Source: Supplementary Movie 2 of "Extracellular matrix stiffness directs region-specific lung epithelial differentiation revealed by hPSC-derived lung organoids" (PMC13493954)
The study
The authors grow lung organoids from human pluripotent stem cells (line H1) in gelatin methacryloyl (GelMA) hydrogels of three stiffnesses, G30 (about 3 kPa), G60 (about 6 kPa) and G90 (about 11 kPa), and ask whether gel stiffness affects which epithelial cells form and how they function.

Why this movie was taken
It is one of three matching movies, one per stiffness, used to examine cilia on airway organoids. This one is the intermediate gel, G60. Organoids kept more than 30 days in airway medium were released from the gel with collagenase and placed in a glass-bottom dish. It is a single-panel, label-free, greyscale bright-field view; no fluorescent marker is used. The methods give acquisition at 130 frames per second; the printed clock runs from 0.000 to 12.667 s, and many frames in the file are repeats. Scale bar 5 µm.

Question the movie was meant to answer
Is there ciliary movement in an organoid grown in the G60 gel, and if so where, how fast, how large and how regular is it?

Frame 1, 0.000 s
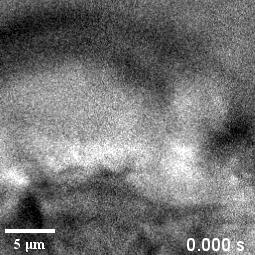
The subject is a small patch of airway epithelium, about 25 µm across and so only a few cells wide, in an organoid grown in the intermediate-stiffness gel. In mature airway, multiciliated cells carry a couple of hundred motile cilia on the apical face, each roughly 5–7 µm long and rooted in a basal body. Dynein motors slide the axoneme's microtubule doublets against one another, using ATP, and this sliding becomes a bend: a fast effective stroke, then a slower recovery stroke. Neighbouring cilia coupled through the fluid can beat together and move mucus, at around 11–12 Hz in human airway samples (PMC7468155; PMC4324059). The clock advances 0.024 s between distinct views, about 42 per second, enough to follow beats slower than about 20 Hz. The movie tests whether cells differentiated in this gel built working cilia; the gel has been dissolved, so any effect of stiffness would be a legacy of growth.

For now the tissue's beating state is unknown, since one frame cannot show motion. Refractive contrast separates darker, textured material, probably cell bodies, from a smooth pale region about 10 µm deep, possibly lumen or surrounding fluid. The ragged, bright-edged border between them is a plausible apical surface, but no individual cilium is resolved. Rhythmic change confined to that border would support ciliary beating; whole-field movement would instead suggest drift.

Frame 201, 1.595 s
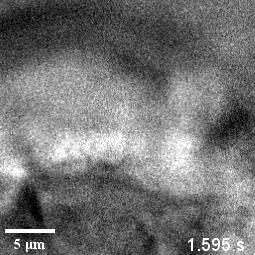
The epithelium's ragged border is beating, and motile cilia are the likeliest cause. Within the bright strip along the presumed apical surface, about 3 µm deep, the pattern rearranges from one view to the next, 0.024 s apart, and does so rhythmically: brightness in the middle of the strip cycles at about 5 Hz. A narrow dark streak at 0.786 s is one momentary pose, and the slanting texture near 1.3 s another. Cilia sweeping through the light path would refract it in this way. The pale region beyond shows no such rhythm, fitting fluid or lumen.

Beside the dark neighbouring cell, a slanted grey process about 3 µm long darkens and fades repeatedly, at 0.12, 0.33 and 0.55 s and again to 1.4 s, so roughly every 0.2–0.25 s. It is probably a group of cilia leaning in and out of view.

The whole tissue also moves, by roughly 0.9 µm at a fairly steady pace. That is probably the freed organoid drifting or settling, so the two motions in my earlier note coexist. Drift would carry the border pattern along without making it cycle.

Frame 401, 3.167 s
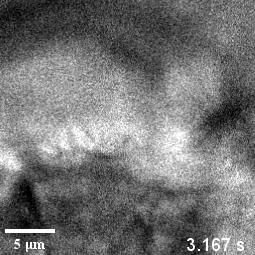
The border most likely carries a tuft of beating cilia, because its rhythm is confined to about 10 µm of presumed apical surface, roughly the width of one or two airway cells. The middle of the tuft still cycles at about 5.4 Hz, and the process beside the dark neighbour at about 4.4 Hz. Two groups only a few micrometres apart therefore beat at different rates, as cilia on two uncoupled cells would.

At 3.167 s the strip is split into slanting stripes about 2–3 µm long and 1.5–2 µm apart. The views 0.024 s before differ clearly, so this is one passing pose of a beat. Motile cilia on one cell are usually packed more closely than that, so each stripe is probably a group leaning together.

The tissue drifts about another 1 µm. It also quivers sideways by only about 0.04 µm at 7 Hz and rocks faintly at 9 Hz. The cell body and bright patch share these shakes, so they are not the tuft's own beat; distant cilia tugging on the organoid, or vibration of the dish, could cause them.

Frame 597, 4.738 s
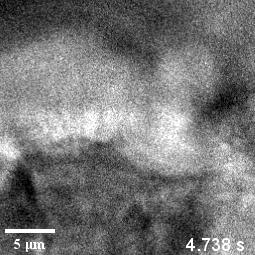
The tuft keeps beating at about 5.3 Hz in its middle and about 4 Hz beside the dark neighbour, so the differing tilts seen here are poses of a repeating stroke. By 3.190 s, one view later, the slanting stripes of 3.167 s have already altered. Near-upright streaks at 4.738 s likewise stand among unlike patterns at 4.714 and 4.762 s. Each pose therefore lasts only a few hundredths of a second, and several beats separate one such pose from the other. Groups of cilia caught at different stroke phases would look like this; rigid drift would preserve the tilt. Which tilt belongs to the effective stroke cannot be told.

A thin grey band, about 1 µm deep, lies between the strip and the darker cell body and moves with the cell. The beat is strongest 1–3 µm above it and fades across it, as expected if cilia are anchored there. It may be the apical cortex with its basal bodies, or shafts too short-swinging to show.

The tissue drifts another 1.2 µm or so toward the pale region.

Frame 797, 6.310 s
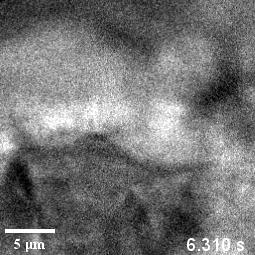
The ciliary tuft has now beaten for over 6 s without an obvious pause, through roughly 30 cycles, which needs axonemal dyneins working on a sustained ATP supply and rules out a single twitch or passing debris. Its middle cycles at about 5.4 Hz, with a slower component near 4.5 Hz, while the process beside the dark neighbour keeps to about 4.3–4.5 Hz. The bright block at 6.310 s is a momentary pose, not the end of a gradual gathering.

Averaging the beats so far by phase shows a stroke-like motion. A dark group, about 1 µm wide, travels roughly 2 µm along the surface toward the dark neighbour in about half a cycle, near 0.09 s, or about 25 µm/s. It could be one bundle sweeping, or successive groups bending in turn. No equally clear return is seen, perhaps because recovering cilia bend closer to the surface or leave focus.

The strip stays about 3 µm deep, shorter than typical airway cilia, probably because they lean or pass out of focus. The organoid drifts about another 1 µm.

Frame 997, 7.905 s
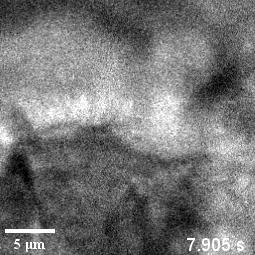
The tuft beats on at about 5.4 Hz, and the process beside the dark neighbour now shows the rhythm most plainly. This slanted grey process, about 3 µm long, stands out near 6.50, 6.76, 7.05, 7.26, 7.50 and 7.74 s and fades in between. It therefore returns about every 0.25 s, close to 4.3 Hz, and was already doing so at the start of the movie. A passive fold of membrane would not be expected to keep that time, so a group of beating cilia is the better reading. Its lower part, near its foot, darkens most; its tip never becomes distinct enough to measure a swing.

The nearly upright streaks at 6.858 s resemble those of 4.738 s, as repeated bending through a limited set of poses would produce.

The middle of the tuft also carries a weaker 11 Hz component, twice its 5.4–5.5 Hz beat. The cycle is therefore not a simple sine, which fits unequal effective and recovery strokes, although cilia crossing the same spot twice per beat would add it too.

The organoid drifts about 0.9 µm, perhaps slightly slower.

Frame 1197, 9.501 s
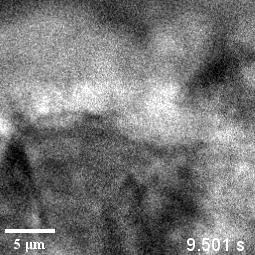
The ciliary tuft keeps the same rhythm as the movie passes 9 s, about 5.4 Hz in its middle, which fits motors still supplied with ATP. Upright, slanted and bunched poses near 8.2, 8.4 and 8.7 s belong to different beats: more than one full cycle separates them, so their order is not the order of a stroke.

The slanted process beside the dark neighbour has not faded away. It darkens near 8.14, 8.33, 8.57, 8.79, 9.05 and 9.24 s, still every 0.2–0.25 s, and its stub-like look at some moments is only its pale phase. The two groups have therefore kept their separate rates for several seconds, so coupling through the fluid has not pulled them into one rhythm. The dark line along the top of the basal band also comes and goes within tenths of a second, probably as proximal shafts bend across it.

The organoid drifts about 1.1 µm, so the slowing I suggested earlier is not sustained.

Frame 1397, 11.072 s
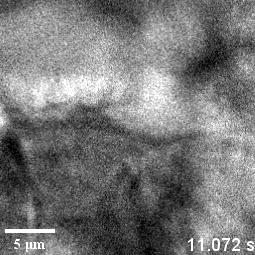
The ciliary tuft beats past 11 s with no quiet spell. Its middle still cycles at about 5.4 Hz, and the strength of that rhythm near 10.0–10.5 s is about the same as before. The smooth look of the strip at some moments there is a phase of the beat, probably when cilia overlap or lean through the focal plane. The process beside the dark neighbour continues at about 4.3 Hz to nearly 10.9 s. Its contrast weakens after 10 s as it approaches the limit of the view, so a real slowing there cannot be judged.

The cell's dark upper boundary can be followed beyond the tuft, beneath the neighbouring bright patch. That patch lacks a clear 4–5.5 Hz beat although it lies against the same surface; most of what it does is share the faint 7 and 9 Hz shaking of the whole tissue. Airway epithelium normally mixes multiciliated with secretory cells, so this stretch may lack motile cilia, or its cilia may be out of focus.

The organoid drifts about another 1.2 µm, carrying boundary and tuft together.

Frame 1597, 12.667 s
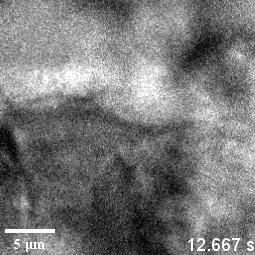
The ciliary tuft beats to the end of the movie, still at about 5.3 Hz in its middle. The slanting streaks near 11.62 s are one pose among rapidly changing ones, and the smoother and mottled looks that follow are further phases. Averaging the beats of the second half by phase repeats what the first half showed: a dark group travels about 2 µm along the surface toward the dark neighbour in roughly half a cycle. The stroke pattern has therefore stayed put on the cell, once drift is removed. The slower process beside that neighbour has almost left the view and can no longer be timed.

The adjoining bright patch and the cell's dark upper boundary mainly shift with the tissue, by another 1.2 µm or so. Drift now totals about 8.6 µm.

Cells grown in the intermediate gel therefore very probably built motile cilia, beating steadily along about 10 µm of apical surface for over 12 s. The beat is slower than the 11–12 Hz reported for human airway (PMC7468155; PMC4324059), which temperature, immaturity or the gel could explain. One patch cannot show whether stiffness mattered.

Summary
The organoid's airway epithelium very probably carries a tuft of beating motile cilia along about 10 µm of apical surface, one or two cells wide. In airway cilia generally, dynein motors use ATP to slide microtubule doublets, bending each shaft through effective and recovery strokes that move fluid and mucus. Here the tuft is a strip about 3 µm deep that cycles from the first second to the last. Its middle beats at about 5.5 Hz, with a weaker component at twice that rate. A slanted process beside the dark neighbouring cell beats at about 4.3 Hz until it nears the limit of the view. Stripes, upright streaks and bright blocks, such as those at 3.167, 4.738 and 6.310 s, are poses lasting a few hundredths of a second. The neighbouring bright patch, the cell's dark upper boundary and the pale space lack a clear beat of this kind. Meanwhile the freed tissue drifts about 8.6 µm, about 0.7 µm/s, and shakes faintly at 7 and 9 Hz as a whole.

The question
The movie answers most of this. Ciliary movement is very probably present in this G60 organoid, confined to the strip between the cell body and the pale space. Its local rates are about 5.5 and 4.3 Hz, taking the printed clock as correct and the distinct views as 0.024 s apart. Both rhythms are fairly regular: the main peak stays within about 5.2–5.6 Hz in successive 1.6 s stretches, the slower one within about 4–4.75 Hz, and no pause is seen. The 9 Hz signal is strong in the strip but in step with the cell body and bright patch, so it is mostly shared rocking and should not be counted as the beat. Amplitude is only estimated: a dark ciliary group moves about 2 µm along the surface in half a cycle, near 25 µm/s, in both halves of the movie. No single cilium is resolved, so a full tip-to-tip stroke, and which direction is effective, remain unknown. The beat is slower than the 11–12 Hz reported for human airway samples (PMC7468155; PMC4324059); the dish temperature is not stated here. Comparing stiffnesses needs the other gels and more organoids.

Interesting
First, two groups a few micrometres apart keep different rates, 5.5 and 4.3 Hz, for about 10 s. They may belong to two cells that are not yet coupled, as cilia on one cell usually share a rate. The difference is secure, the cell assignment a guess. Membrane or ZO-1 labelling during filming would test it.

Second, the beating surface adjoins a much quieter bright patch. The quiet stretch may belong to a secretory or still-differentiating cell, or its cilia may lie out of focus. The contrast in activity is secure, the cell identity a guess. Refocusing during filming, then staining the same spot for acetylated tubulin, FOXJ1 and MUC5AC, would separate these.

Third, the cilia may face an enclosed lumen. The dark arc beyond the pale space moves with the cells, by nearly the same distance, as an opposite wall or fold would. Confidence is low to moderate, because the arc is blurred. A focal series, or actin and ZO-1 staining to mark the apical side, would test it.

